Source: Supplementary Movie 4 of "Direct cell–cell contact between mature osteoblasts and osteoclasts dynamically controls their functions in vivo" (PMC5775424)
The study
The authors use intravital two-photon microscopy of skull bone in living, anaesthetised mice to film bone-forming mature osteoblasts and bone-resorbing mature osteoclasts together, and test how the two cell types relate in space and time, with and without intermittent parathyroid hormone (PTH).

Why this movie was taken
It is the 1-week PTH condition in a series with untreated, 3-week and 6-week mice. A female Col2.3-ECFP/TRAP-tdTomato mouse received PTH (40 µg/kg/day, 5 days, under the skin). Cyan: osteoblasts (ECFP); red: osteoclasts (tdTomato); blue: bone (second harmonic signal); yellow: voxels where software finds cyan and red surfaces colocalised in 3D, scored as contact. One visual field, maximum projections of stacks on the inner skull surface, about 5 min apart. The printed clock goes from 0:00:00 to 8:00:00 (h:min:s). The first frame has blue and no yellow; the last has yellow on black. The file probably plays the recording and then its contact analysis, with the clock restarting, but this is inferred. Scale bar 100 µm.

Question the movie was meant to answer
After one week of PTH, how are the two cell types arranged, and do they touch, where, how often and for how long?

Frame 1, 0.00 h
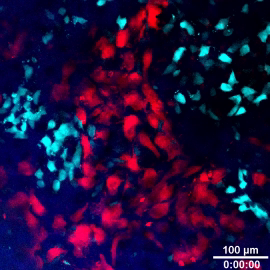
Bone remodels as osteoclasts, multinucleated cells fused from monocyte-lineage precursors, dissolve matrix with acid and proteases, and osteoblasts lay down new collagen that mineralises. The two lineages signal to each other through secreted factors such as RANKL and possibly by direct membrane contact, which fixed sections cannot time. Here ECFP, driven by a collagen I promoter fragment, marks mature osteoblasts, tdTomato under TRAP control marks mature osteoclasts, and second harmonic signal from collagen shows the bone. PTH acts mainly on osteoblast-lineage cells; in other work, intermittent doses favour formation and can reactivate quiescent lining cells. The movie asks whether a week of PTH brings the two populations together, and for how long they touch.

At the start they occupy largely separate territories. Large, irregular osteoclasts, some with elongated extensions, fill a broad central zone, probably a resorbing area. Smaller polygonal osteoblasts form a dense group on one flank and a looser field on the other, plus a small outlying cluster. Along the dense group's edge, osteoclasts lie directly against osteoblasts, and a few dim osteoblasts sit within the osteoclast zone, so mixing is limited but present. Overlap in a projection can hide separation in depth, so these are candidate contacts only. One frame shows neither motility nor resorption.

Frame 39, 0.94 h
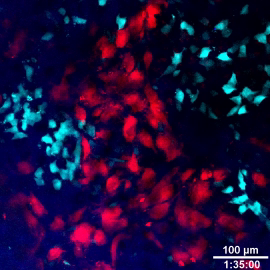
Over these 95 minutes on the printed clock, osteoclasts remodel their shape while largely holding their territory, and osteoblasts stay nearly anchored. A central osteoclast draws in its thick tail, mostly within the first 45 minutes, leaving a rounded body with a fine process. Another, near the upper edge of the zone, shortens and thins its connection toward its neighbours, while a third, beside the dense osteoblast group, bulges into a more distinct lobe. Such reshaping probably reflects podosome turnover and actomyosin contraction as adhesions are released and rebuilt. It could mean repositioning or sampling of neighbours, but does not show whether these cells are resorbing.

Osteoblasts change outline only slightly, as expected of cells attached to matrix and one another. Along the dense group's edge, the elongated osteoclast remains beside the same osteoblasts throughout, making a lasting contact more plausible, although depth separation remains possible. The two territories have not mixed further.

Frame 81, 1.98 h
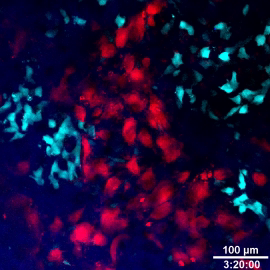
Osteoclasts keep reshaping within their territory over these 105 minutes on the printed clock. The large cell on the zone's sparse-osteoblast flank gradually withdraws its long upper extension, most clearly in the second half, and ends as a compact body. The pear-shaped cell near the top of the zone loses its tail and rounds up. Such withdrawal probably reflects podosome disassembly and actomyosin contraction; whether these cells stop resorbing or reposition cannot be read here. An elongated osteoclast below the dense osteoblast group dims markedly, perhaps by flattening or changing depth, so its loss is not established.

The osteoblasts stay in place but are not static: in the dense group, gaps widen and several rounded cells become more angular and branched, probably by shifting their contacts with matrix and neighbours. Beside them, the slender osteoclast holds its place along roughly 45 µm of the group's edge, neither gaining nor losing ground. That candidate contact has persisted since the start. At the group's upper corner, another osteoclast still overlaps a small, dim osteoblast, as it has from the outset, and the rest of the boundary shows little new mixing.

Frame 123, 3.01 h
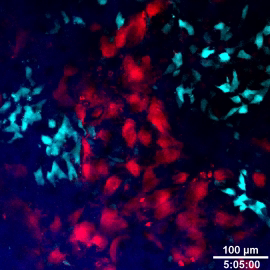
The osteoclasts are now remodelling along the boundary itself. At the dense osteoblast group's upper corner, the osteoclast that has overlapped a small, dim osteoblast since the start draws its lower end into a tapering process, which slides about 5 µm along that osteoblast toward its dim neighbour. This probably reflects actin-driven extension with new adhesion. It reshapes an existing candidate contact; neither a true touch nor attraction to osteoblasts is established.

The slender osteoclast below stays beside the same osteoblasts, but a narrow dark gap separates much of their edges, so proximity is better supported than continuous contact. Its lower end becomes a brighter, more compact body, perhaps as cytoplasm gathers there or a cell underneath changes depth, while the nearest osteoblast at the group's lower margin brings a pointed end up to it.

Deeper in the zone, a spiky osteoclast smooths its outline, while the large osteoclast facing the sparse field lengthens until its lower end appears to join the cell below. Retraction and extension thus proceed side by side. The osteoblasts remain anchored; those at the dense group's lower margin become narrower and more separated. The territories otherwise persist.

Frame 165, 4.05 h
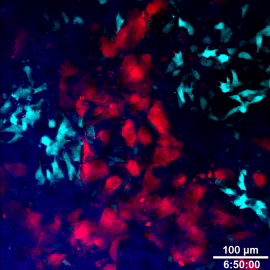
Osteoclasts are both breaking and making connections over these 105 minutes on the printed clock. The osteoclast at the dense group's upper corner withdraws its tapering process by about 15 µm, mostly after 6:00, and rounds up. The small, dim osteoblast it overlapped lengthens a few micrometres after it, so their edges still meet at the end. That candidate contact is therefore shrinking through osteoclast retraction, but has not clearly ended.

Below it, the slender osteoclast keeps its place along the group's edge. Its lower body broadens and brightens, while the neighbour on its inner side, continuous with it in outline for hours already, dims slightly. Deeper in the zone, a faint osteoclast builds a curved bridge to the large triangular cell above and reaches toward cells below, as one of those draws in its upper lobe. Beside the top-edge osteoblast, the notch between two osteoclasts fades until they look like one body. Cultured osteoclasts do fuse with one another and form cytoplasmic bridges between compartments (PMC3349023), but overlap in depth could look the same here.

Osteoblasts remain anchored while many become more slender and pointed, including those in the sparse field, probably through slow cytoskeletal remodelling. The separate territories persist.

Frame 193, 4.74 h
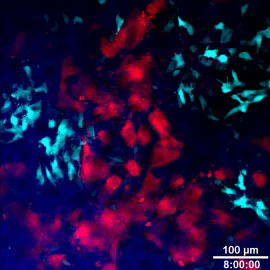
Over these last 70 minutes, the osteoclast at the dense osteoblast group's upper corner, which had just rounded up, loses its discrete body. It dims and flattens mostly between 7:10 and 7:35, while the faint, curved osteoclast beside it brightens along its near side and extends upward to a point. The opposite changes suggest that cytoplasm moved into a shared cell, by fusion or because the two were lobes of one osteoclast all along. Independent spreading or a shift in depth remains possible. Either way, the upper of the small, dim osteoblasts below lengthens by only about 5 µm toward the receding edge.

Across the zone, the large osteoclast facing the sparse osteoblasts draws in its upper end, shortening without advancing toward them. The slender osteoclast still lines the dense group's edge, so this candidate contact has lasted the whole eight hours, whereas the one above it has dwindled late. The osteoblasts remain anchored, though several at the dense group's lower margin keep narrowing. Osteoclasts, then, do much of the boundary remodelling, with smaller changes in osteoblast shape, and the territories never broadly intermix.

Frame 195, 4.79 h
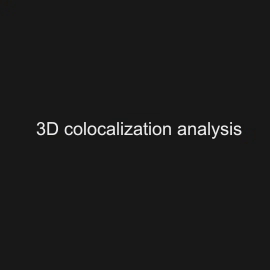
The cells show nothing new here: the recording has ended at 8:00:00, and a title card introduces the 3D colocalization analysis. This confirms that the file turns next to contact scoring, so the missing cells reflect an edit, not a biological event.

The analysis addresses what the projections left open, whether osteoclasts and osteoblasts that look adjacent also meet in depth. If the slender osteoclast really touches the dense osteoblast group, colocalised voxels should recur along that edge. The osteoclast that overlapped a dim osteoblast at the upper corner and then drew back should give a signal that weakens late, and the dim osteoblasts within the osteoclast zone could reveal contacts hard to judge by eye.

Even so, two-photon resolution, poorest in depth, is far coarser than the gap between two membranes. Colocalisation will therefore support very close apposition, but cannot by itself show membrane binding or signalling, and thin or dim processes may be missed.

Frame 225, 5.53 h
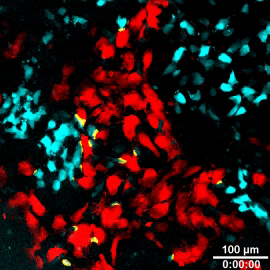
The clock has reset to 0:00:00, so the analysis replays the opening of the recording. It shows that osteoclasts and osteoblasts already meet at a minority of sites while keeping largely separate territories. Roughly fifteen small patches are scored as contact. Several thin strips line the slender osteoclast's side facing the dense osteoblast group, supporting close apposition in depth there, though in interrupted stretches.

Many other patches join osteoclasts to dim osteoblasts, including two on a triangular osteoclast within the zone. These osteoblasts may be deeper, flatter or expressing less reporter. The sparse field and the interior of the dense group carry essentially none, so contact follows the boundary and these scattered cells.

The osteoclast at the group's upper corner bears one of the largest patches, so its overlap with the dim osteoblast was already close apposition in depth at the start, before its tapering process formed. One isolated patch near the lower edge lacks an obvious cell pair and could be autofluorescence. Duration cannot be judged yet.

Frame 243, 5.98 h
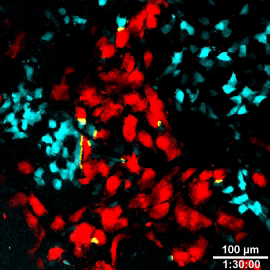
Contacts between the two cell types now separate into lasting and short-lived ones. Along the dense osteoblast group, the slender osteoclast's broken strips join into a nearly continuous line by 0:30, which persists to 1:30, so the two cells are probably tightening their apposition along a shared edge. The large patch at the group's upper corner and the one on the compact osteoclast just below also hold throughout, though the first changes shape.

Elsewhere contact turns over. The triangular osteoclast keeps two patches until 1:00; by 1:30 one is gone and the other has shrunk as its side lobe narrows, while the dim osteoblasts remain nearby. This suggests osteoclast retraction broke the contact. A few lower patches vanish, and a new one appears at 1:30 where an osteoclast meets a dim osteoblast on the sparse-field flank, leaving about ten sites. With 30-minute steps and a colocalisation threshold, small losses could partly be dim signal dropping below detection.

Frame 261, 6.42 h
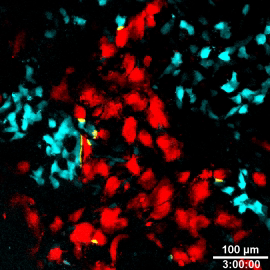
The contacts are sorting further: those at the dense osteoblast group's edge endure, while scattered ones inside the osteoclast zone are lost. The slender osteoclast keeps its nearly continuous line of colocalisation through 3:00, plus a short strip on its inner side, and the patches at the group's upper corner and on the compact osteoclast persist. Two cells that both hold their place probably stay apposed by default, so persistence alone does not show adhesion or signalling.

The sparse-flank contact is gone by 2:00, having been scored at only one time point. The triangular osteoclast keeps its remaining patch until 2:00 and loses it by 2:30 as its body narrows, while the dim osteoblast's thin process still points toward it. Osteoclast withdrawal again seems the likelier cause, though dim signal makes scoring fragile. A patch over a small, bright sliver near the lower edge appears only at 2:30, probably the suspected autofluorescence crossing threshold. About eight sites remain, and the territories have not mixed.

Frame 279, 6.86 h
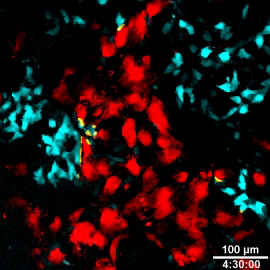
The contacts now concentrate where osteoclasts converge on the small, dim osteoblasts at the dense group's upper corner. The single patch beside the compact osteoclast spreads over the adjoining dim osteoblast from 3:30, becoming several patches by 4:30, probably as thin osteoclast processes spread across it, although rising dim signal could also cross the threshold. The osteoclast above tapers downward and its patch lengthens with it, so the process extends an existing contact. The slender osteoclast keeps its line, somewhat broken by 4:30, with a speck appearing at its lower end, where a pointed osteoblast has just reached it.

Away from this edge, contact is briefer. The large osteoclast facing the sparse field bears a patch at 3:30 and 4:00, on the same dim osteoblast that scored at 1:30, so contact there recurs or hovers near threshold. The lower osteoclast's patch is gone by 4:00. Two further contacts, on osteoclasts beside a top-edge osteoblast and the small outlying cluster, persist, so stability is not exclusive to the dense group's edge. A speck also appears on the cluster's lower side, facing another osteoclast.

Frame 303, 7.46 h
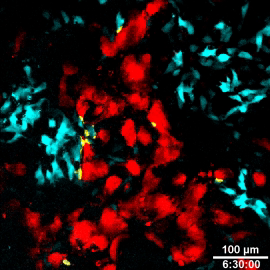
Contact along the dense osteoblast group is being redistributed rather than lost, and both cell types shift it. The slender osteoclast's line breaks up along its middle while patches grow at its two ends, the lower one from about 5:30 and clearly large by 6:00. At that lower end, a pointed osteoblast lies against the osteoclast's broadening lower body, and just above it the osteoblast edge opens a gap, so osteoblast reshaping and osteoclast spreading together probably move the contact. Along the middle, faint osteoclast signal at the edge may simply fall below threshold. At the upper corner, patches merge beneath the dim osteoblasts, but by 6:30 the tapering osteoclast above has drawn up, shrinking its patch.

The large osteoclast facing the sparse field regains a patch at 5:30 that lasts to 6:30, the third time this site scores. Faint osteoblast signal overlaps it between scorings too, so the cells probably stay close while detection lapses. The outlying cluster loses its lower patch by 6:30 as the osteoclast below recedes, but keeps the upper one. The lower-edge sliver is scored again from 6:00, now beside an extending osteoclast, so real contact competes with autofluorescence.

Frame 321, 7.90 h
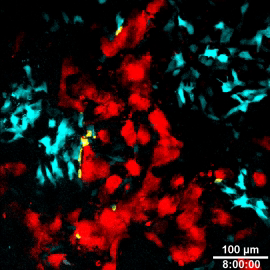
The slender osteoclast regains its apposition to the dense osteoblast group. Colocalisation returns along its middle by 7:00, is nearly continuous at 7:30, and remains with small gaps at 8:00. The break in the middle was therefore reversible, or a threshold effect, while the enlarged patches at both ends last. At the upper corner, the tapering osteoclast draws away and merges in outline with its faint, curved neighbour. The dim osteoblast below lengthens after it, so a speck of contact moves up with them and barely survives. The compact osteoclast's contacts below hold.

The large osteoclast facing the sparse field keeps its patch until 7:30 and loses it by 8:00. A dim osteoblast in the lower zone is scored at 7:00 and 8:00 but not between, suggesting flicker around threshold, and a patch appears at 8:00 on a large osteoclast nearby. The lower-edge sliver stays visible but unscored, favouring autofluorescence again. The top-edge and outlying-cluster contacts persist.

In this field after a week of PTH, then, territories stay mostly separate, with a few contacts lasting hours and others coming and going as cells reshape. One field cannot attribute any of this to PTH, and apposition alone does not show signalling.

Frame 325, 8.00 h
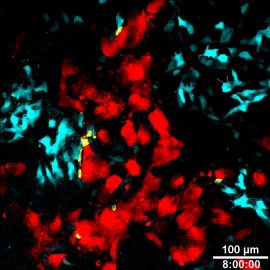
The cells do not change here: the clock stays at 8:00:00 and every osteoblast, osteoclast and scored contact is identical, so this is the final time point held on screen. The stillness adds no evidence that any contact is stable.

The end state does show where contact remains. Most of it lies along the dense osteoblast group, where the slender osteoclast's broken line runs up to larger patches on the small, dim osteoblasts. Single patches mark the top-edge osteoblast and the outlying cluster. Two small ones lie in the lower zone; the one on a large osteoclast there has almost no osteoblast signal beneath it and is the less certain of the two. The sparse osteoblast field bears none. Most osteoclasts therefore end the eight hours without detectable contact, so any signalling between the two lineages here would probably rely largely on secreted factors, or on contacts too fine or too dim to score.

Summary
Osteoclasts resorb bone and osteoblasts rebuild it, coordinating through secreted factors and possibly contact. Here the two populations keep largely separate territories for eight hours. The osteoblasts stay anchored but grow more slender and angular, most measurably after about 4:00. The osteoclasts hold their zone while retracting tails, extending processes and joining outlines with neighbours, probably through podosome and actomyosin remodelling.

The contact analysis replays the same recording. About fifteen sites score at 0:00 and roughly eight by 3:00. The slender osteoclast beside the dense osteoblast group forms a nearly continuous line from 0:30, which breaks up around 5:30–6:30 and returns by 7:00–8:00. At the group's upper corner, contact spreads over dim osteoblasts by 4:30. The tapering osteoclast above them, in contact from 0:00, withdraws from about 6:00 and keeps only a speck at 8:00. The triangular osteoclast within the zone loses its contacts by 2:30 as it narrows. Osteoclast movement thus explains several losses, but osteoblast reshaping also contributes, as at the slender osteoclast's lower end from about 4:30. Resorption, bone formation and signalling were not measured.

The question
Partly answered. After a week of PTH the populations are mostly segregated, clear at 0:00 and 8:00. They meet at a minority of sites, mainly along the dense group's edge, with others at dim osteoblasts, the top-edge osteoblast and the outlying cluster (analysis at 0:00, 4:30 and 8:00). Some sites score through most or all of the eight hours; others appear once, last one to two hours, or recur, as on the osteoclast facing the sparse field (1:30, 3:30–4:00, 5:30–7:30). The analysis steps by 30 minutes, which limits timing, and flicker near threshold blurs frequency. Two-photon resolution supports apposition, not membrane binding. Sister fields score about 10–19 sites untreated, 29–40 at three weeks and 18–31 at six, against 6–16 here, so this field resembles the segregated untreated one. Later work from this group likewise describes segregation at rest and intermingling after three weeks of PTH (PMC8035405). One field per condition cannot show what one week of PTH changed.

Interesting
1. Osteoblasts become slender and pointed in both the dense and sparse fields (0:00 versus 5:05 and 8:00); separate cells' width-to-length ratio falls from about 0.62 to 0.51. The change is fairly certain, its cause is not. The untreated sister field shows no net narrowing and the three-week field does, but these are single fields. PTH elongates late osteoblast-lineage cells in culture (PMC4420268); anaesthesia or light exposure could also contribute. Test with vehicle-treated mice, timed doses and sparser imaging.

2. Osteoclast outlines merge, as between two cells beside the top-edge osteoblast (3:20 to 8:00) and near the dense group's upper corner by 8:00. This could be fusion, or lobes of one cell reconnecting, both seen in culture (PMC3349023); I am unsure, because projection could also join outlines. Photoconvert single osteoclasts and follow whether label spreads to neighbours.

3. Many contacts involve dim osteoblasts, while the sparse field has almost none. Low Col2.3 activity could mark lining or less active cells that osteoclasts can reach, or these cells may simply lie deeper. Moderately sure of the pattern, unsure of its meaning. It matters because osteoclasts touching osteoblasts were reported not to resorb (PMC7604953). Compare depth-corrected ECFP with a second maturation marker, and count contacts against randomly repositioned cells.

